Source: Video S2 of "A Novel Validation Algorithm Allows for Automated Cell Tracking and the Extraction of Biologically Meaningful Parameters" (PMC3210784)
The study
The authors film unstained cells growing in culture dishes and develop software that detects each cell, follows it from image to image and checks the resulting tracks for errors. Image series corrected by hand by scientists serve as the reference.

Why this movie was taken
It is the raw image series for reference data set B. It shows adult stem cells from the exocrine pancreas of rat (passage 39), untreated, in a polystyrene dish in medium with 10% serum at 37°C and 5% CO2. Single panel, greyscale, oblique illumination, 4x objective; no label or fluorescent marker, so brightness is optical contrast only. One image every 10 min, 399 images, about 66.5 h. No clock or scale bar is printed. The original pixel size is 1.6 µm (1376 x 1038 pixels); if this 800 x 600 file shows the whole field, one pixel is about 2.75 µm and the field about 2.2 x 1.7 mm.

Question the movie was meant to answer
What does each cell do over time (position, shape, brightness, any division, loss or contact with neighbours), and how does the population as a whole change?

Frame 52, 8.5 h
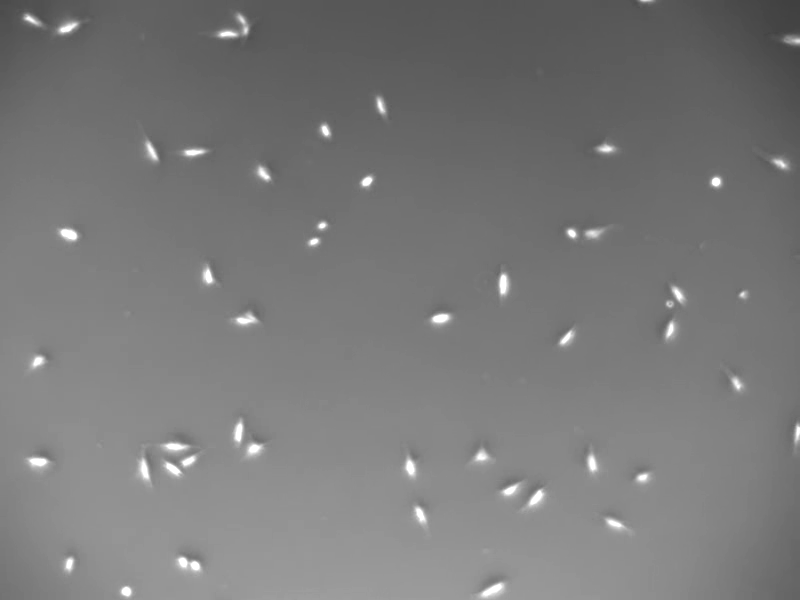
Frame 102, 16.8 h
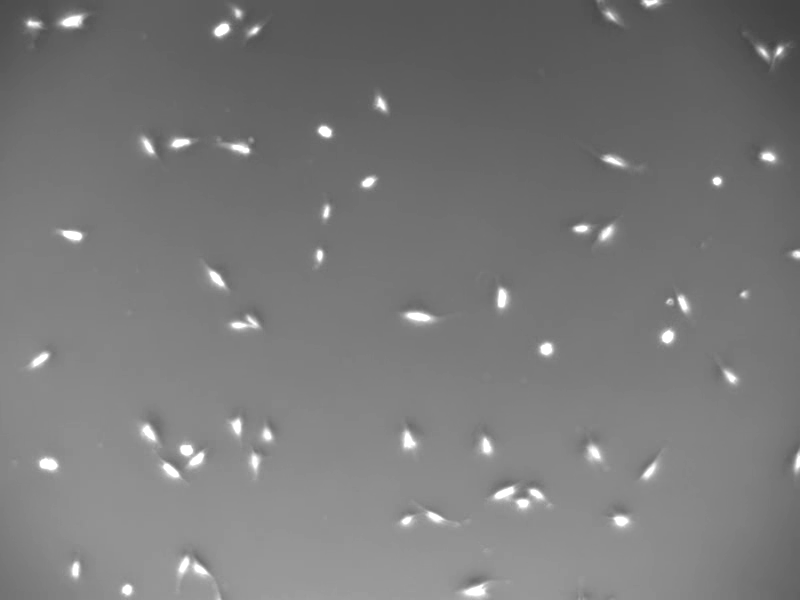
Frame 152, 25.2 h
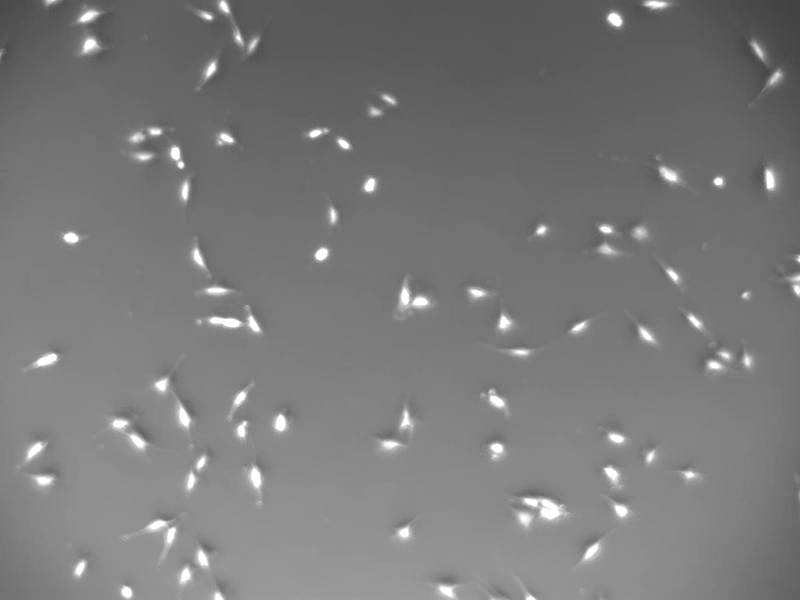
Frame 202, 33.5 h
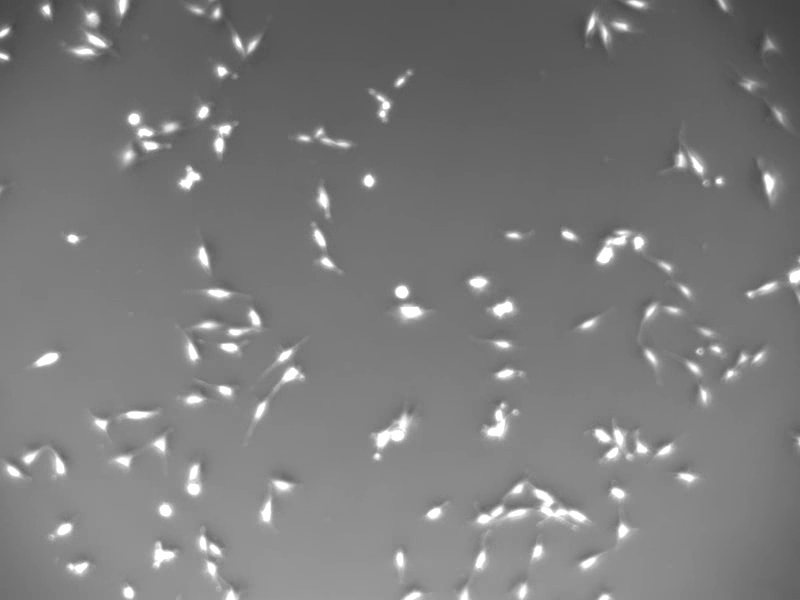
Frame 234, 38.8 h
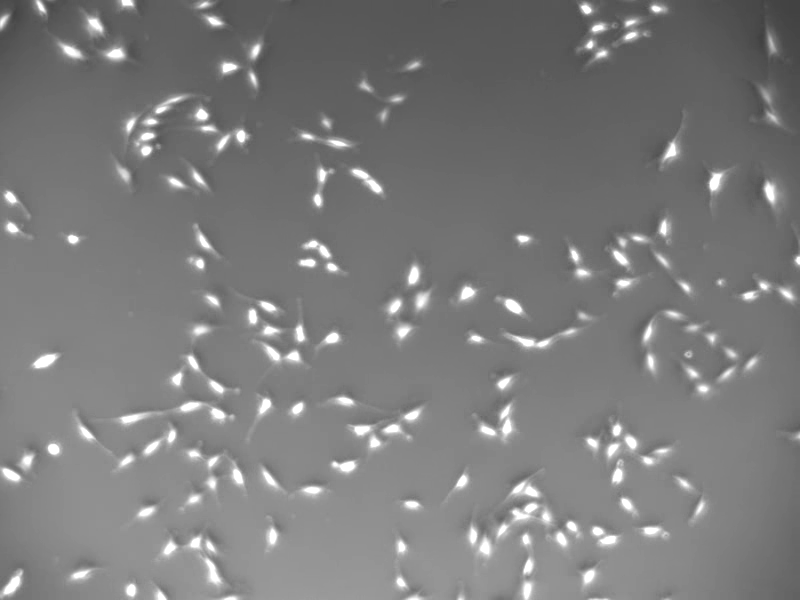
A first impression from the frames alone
Furrow regression in two untreated cells is followed by different fates. Both cells round, pinch into two lobes, then refill the waist: the central cell at 4.5-6.2 h and the left-hand cell at about 42-47 h. The central cell re-enters mitosis near 21 h and gives two bulky cells at 22.7 h that found the foursome. The left-hand cell has had over 19 h by the end, longer than the central cell's roughly 17 h delay, and has not rounded again; it becomes two joined lobes. Established knowledge: failed cytokinesis can give binucleate tetraploid cells, and many such cells arrest. Inference: these passage-39 cells sometimes pass that checkpoint and sometimes do not, so polyploid sublines may be accumulating. Both failures seen clearly were in isolated cells, where they are easiest to detect, so the true rate in clusters is unknown.

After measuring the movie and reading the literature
Two failed divisions led to enlarged, dividing families
In one untreated dish of rat pancreas stem cells, two cells that began to split became single again, divided 14 to 16 hours later and founded families of larger dividing cells, while the supposed second case on the left probably split normally into two touching cells.

Nothing here labels nuclei or DNA, so ploidy, binucleation and checkpoints are untested. What can be tested is whether the cells really became one again. The first reader named phase contrast as the refutation test, and the paper supplies it: Video S3 is the same field, matched frame by frame.

The central cell passes. It rounds at 4.5 h, furrows, shows two bodies for about half an hour, then is a single dark spindle by about 6.2 h and for some 14 h. At 20.5 h it rounds as one large sphere with no sister left over and yields two bulky daughters. The 16.0 h interval is within the spread of data set B life times in Figure 13C, so it is not evidence of delay.

The left cell probably fails the test. A bright ridge separates touching sisters: it was present in 20 of 20 frames from two known pairs and absent from two known single cells. The left cell shows no ridge before mitosis and a clear one at the last three frames sampled (384-400). At 320-376 the result is mixed, and at 264-310 unmeasurable. I favour completed division at about 72%. It had also gone 42 h without dividing beforehand, so its later silence says little about arrest.

Among 34 early divisions, two clearly regressed and a third, near the image edge, may have. The second clear case, at the upper left, re-entered mitosis 14.3 h later. Thus 2 of 2 clear cases cycled on; with two cells, no arrest frequency follows. In one other movie scored, the only candidate was probably two touching cells.

Size hints at genome doubling. The two failed cells grew 1.45 and 1.41 times in rounded area by their next mitosis; daughters in four control families mostly changed 0.9-1.25 times, though one reached 153 px. Nine family mitoses were each larger than about 93% of 194 others. Against this, the excess over contemporaries is only about 1.2 times in area, the pixels saturate, and relatives are not independent.

The source text I read and Figures 3, 4, 12 and 13 do not report it. The kind of event is known: untreated mouse fibroblasts fail cytokinesis spontaneously and some then divide (PMC13147676), and human fibroblasts can cycle after failure (PMC554097). What remains new is this cell type and two followed families. The contrast in fates is not supported.

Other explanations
1) Central: two sisters stacked under one halo. Against: single dark spindle in the sampled frames 38-122, ridge 0-2 in frames 40-115 against 20-38 for known pairs, one mitotic sphere, no leftover cell. About 5%. 2) Central: one sister lost. Against: both lobes seen converging at 35-38 at 10-min steps. About 3%. 3) Left: failed cytokinesis and arrest (first reader). For: waist refills, one dark mass at 330-345, ridge absent at several frames 320-376, no further rounding in 24 h. Against: two bodies at 384-400; slow before mitosis too. About 28%. 4) Enlargement is ordinary growth after plating. For: population median rises 106 (n = 6) to 128. Against: control families grow less. About 30%. 5) Fusion with an unrelated neighbour: excluded for the central cell, both lobes come from one round cell. 6) Frame artefact: no duplicates, no jumps at these frames.

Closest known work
PMC13147676 (opened, by keyword): untreated mouse embryonic fibroblasts become binucleate spontaneously, over 80% of genome doublings by cytokinesis failure in time-lapse; about 30% of binucleate cells divide to mononuclear tetraploids. Same: spontaneous failure, later division. Differs: mouse, low passage, nuclei and cell cycle labelled. Left as new: only the cell type (late-passage rat pancreatic stem cells), and following 2 families through later mitoses with large size kept. PMC554097 (opened, by keyword): diploid human fibroblasts do not arrest simply because cytokinesis failed. Same: cycling after failure. Differs: drug-induced. Search results only, not opened: PMC6565746 (rodent tetraploid cardiac interstitial cells), PMC6126028 (polyploid murine adipose stem cells), PMC5287111 (p53 activation after failed cytokinesis).

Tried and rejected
Oblique-only scoring: unsafe, touching sisters look fused (left cell; S5 candidate). First area script returned nothing, rewritten. Mann-Whitney p-values for family size (0.0003 and 0.01) not used as proof: relatives are not independent and families were chosen after the fact. Ridge test failed to give values for the left cell at 264-310. A cycle delay after failure was rejected (Figure 13C). No rate attempted late or in clusters. Searches for ploidy of these rat cells found nothing direct.

